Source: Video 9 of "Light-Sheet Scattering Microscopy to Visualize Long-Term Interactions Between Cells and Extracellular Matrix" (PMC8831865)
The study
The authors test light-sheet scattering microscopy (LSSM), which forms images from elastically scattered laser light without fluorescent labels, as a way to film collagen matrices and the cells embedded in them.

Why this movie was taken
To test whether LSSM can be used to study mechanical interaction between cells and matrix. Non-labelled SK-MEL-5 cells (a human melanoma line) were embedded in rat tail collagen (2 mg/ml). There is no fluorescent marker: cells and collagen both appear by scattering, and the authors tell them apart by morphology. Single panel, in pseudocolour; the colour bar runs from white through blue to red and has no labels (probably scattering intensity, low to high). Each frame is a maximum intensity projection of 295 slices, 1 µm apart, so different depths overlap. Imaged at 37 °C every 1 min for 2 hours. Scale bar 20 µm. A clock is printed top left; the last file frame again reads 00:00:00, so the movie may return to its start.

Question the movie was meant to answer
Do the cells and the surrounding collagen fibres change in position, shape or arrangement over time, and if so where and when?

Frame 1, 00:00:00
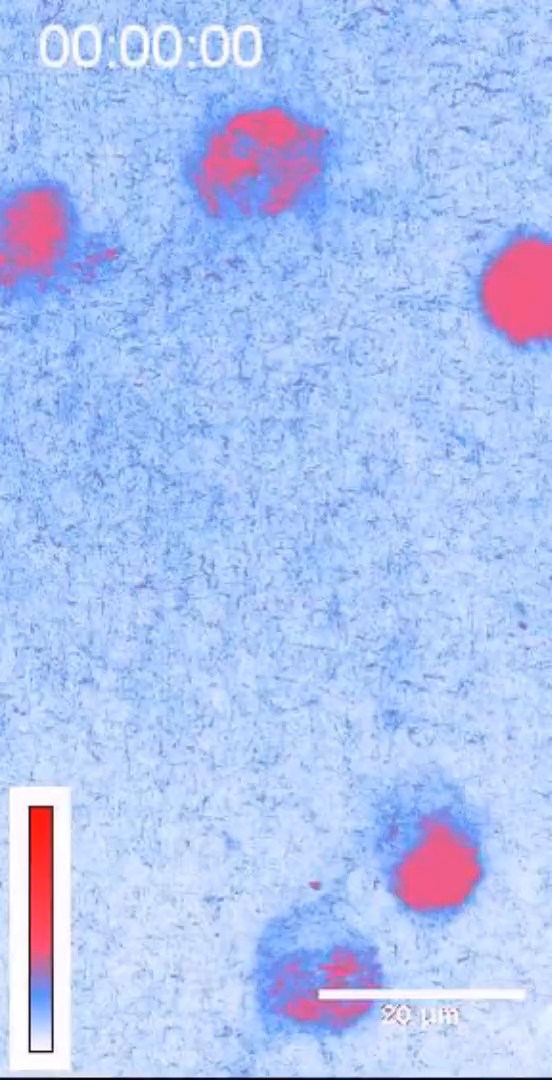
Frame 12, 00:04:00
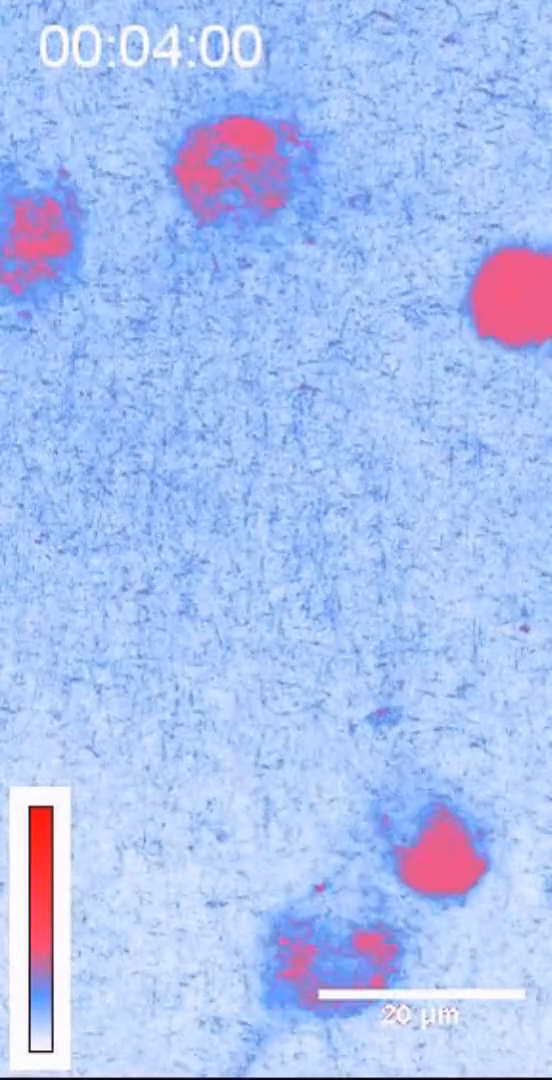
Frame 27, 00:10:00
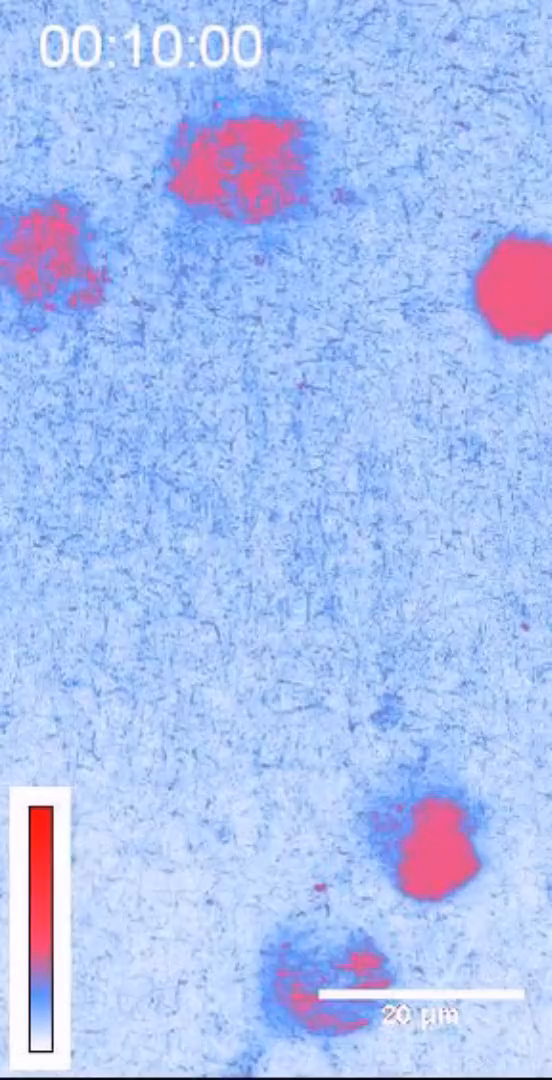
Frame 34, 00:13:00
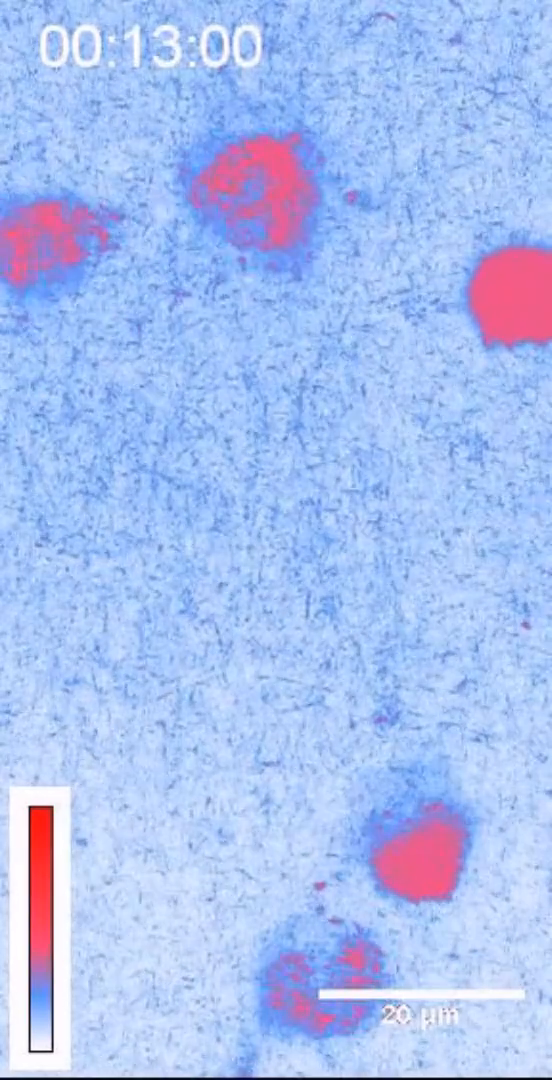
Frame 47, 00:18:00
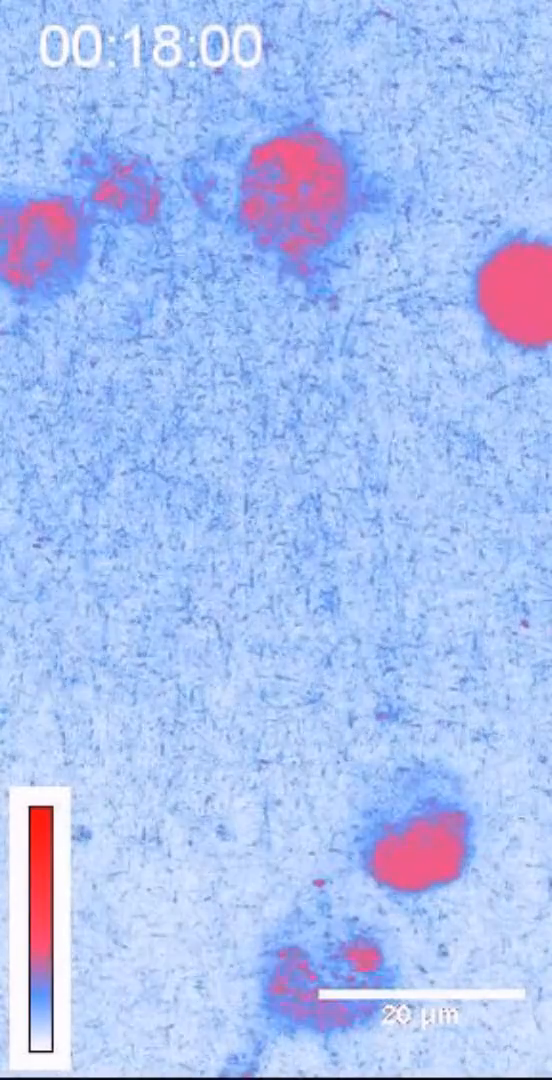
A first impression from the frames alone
The left-edge cell's 'protrusions' may be one small motile body crawling around it, and the cell goes quiet once the body leaves. Seen: strongly scattering strands or lobes appear in turn on the lower flank (start and about 00:10), inward flank (00:06, 00:13), upper-inward side (00:17-00:22) and top (00:23-00:24). They shrink against the cell at 00:27-00:28 and re-emerge at 00:30-00:37. From about 00:41 a patchy ring stays separate, and the left-edge cell is then round with little surface probing. Inference: what the notes called successive protrusions could be a single small cell or fragment moving over or under the larger cell. Alternatively, the cell may have pinched off its most motile part and lost protrusive activity with it. Either would be more unusual than ordinary probing and would change how the first 40 minutes are read.

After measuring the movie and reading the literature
Small body circles one melanoma cell, then leaves
In one film, what look like successive protrusions from one melanoma cell are, from about the ninth minute, best read as a single small body that slides around the cell, separates, moves back against it and then travels to the neighbouring cell, though whether it was ever joined to the cell could not be tested.

The deciding tests cannot be run: there are no z slices, no membrane dye and no nuclear dye. What follows is one body beside one cell in one maximum-projection movie.

Melanoma cells in collagen often round up and push out lobes, so a reader would take the lobes around the left-edge cell as ordinary probing. The pixels point elsewhere from about 9 minutes. I reduced the file to 120 real time points, turned colour back into scattering and followed what lies outside the cell's round outline. At 9-41 min one lobe holds at least 80% of the area in 31 of 33 minutes. It slides from the lower flank past the inward side to the top, then part of the way back, in median steps of 5.7 degrees against 28.6 when the order is shuffled. At 20-23 min it is a separate object. A maximum projection can create false contact but cannot hide a neck as bright as the body. It is mostly hidden against the cell at 28-30 min, re-emerges, and becomes a ring-like body that reaches the upper cell within the next hour.

Several measurements go against this. Minutes 0-8 are jumpy (3 of 7 large steps), with almost no lobe at 2-3 min, so the early lobes may be ordinary. Seven of 33 later minutes hold more than one lobe. The upper cell's fixed tethers are also smooth in time, so smoothness does not prove independence. The gap depends on threshold, and a faint bridge stays above background until about 59 min.

That the cell goes quiet once the body leaves is only loosely right. Its lower flank smooths from 13-20 min, before departure, and the early irregularity may partly be the body. Edge motion drops in the upper cell too, though its outline does not smooth. A lost motile part is possible, not shown.

I put an independent body, cell or fragment, at about 0.6 for 9-41 min, and an attached travelling bleb at about 0.3. Other movies do not test it (0 of 4).

The paper does not mention the body, though Figure 3E and F show it. Figure 3E's labels run at about twice the movie clock. The nearest paper opened describes blebbisomes, motile fragments seen also from melanoma cells in collagen. What remains new is the circling, return and transfer in a single case; a small amoeboid cell would be more ordinary.

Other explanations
1. Attached bleb or lobe circling the cell until about 35-59 min (about 0.3). For: smooth sweep, near disappearance at 28-30 min, weak bridge to 59 min. Against: gap at 20-23 min at thresholds 0.20-0.22; later travel to another cell.
2. A large fragment pinched off by the cell, blebbisome-like (about 0.15-0.2; overlaps with both the best reading and rival 1, according to when it came free). For: flank quiets, weak bridge, size in the published range. Against: quieting starts from about 13 min, before separation; no birth is seen; the body may have been there from frame 1.
3. Ordinary protrusions at 0-8 min, a body only later (about 0.4 for that period alone): lobe lost at 2-3 min and 3 of 7 large jumps.
4. Chance overlap of a body at another depth (about 0.15 for lack of true contact). The stack is 295 um deep; against it, the path hugs two cells in turn. The body would still be independent.
5. Drift, repeated frames or display artefact: rejected (<0.03).

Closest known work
PMC11906356 (opened at search words) is nearest: blebbisomes, motile nucleus-free fragments averaging 10 um and up to 20 um, including apparent ones from human MV3 melanoma cells in 3D collagen by light sheet. Same: melanoma, collagen, size, motility. Differs: theirs are left behind in a single retraction through a nanotube. Left as new here, from one unlabelled case: the body's travel around a cell, return against it, and move to a second cell; identity as a fragment is untested.
Not opened, abstracts only: PMC4484459 (large oncosomes, 1-10 um, from shed blebs); PMC4552846 (needle-cut Dictyostelium fragments bleb); PMC8253594 and PMC4522647 (attached leader blebs); PMC8253101 and PMC4651903 (amoeboid melanoma cells, which cover the small-cell reading).

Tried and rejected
Linking-path test before 16 min is invalid (it picked the upper cell) and not used. At thresholds 0.17-0.18 the separation count picks other objects at 27-33 min, so it is reported but not relied on. Summed cell-plus-body area cannot tell retraction from overlap in a projection. That the cell goes quiet only after 41 min was tested and rejected. Smoothness as proof of independence was dropped, since the upper cell's tethers pass it too. Speed (median 0.7 um/min) is not relied on because of centroid noise and the scale conflict.

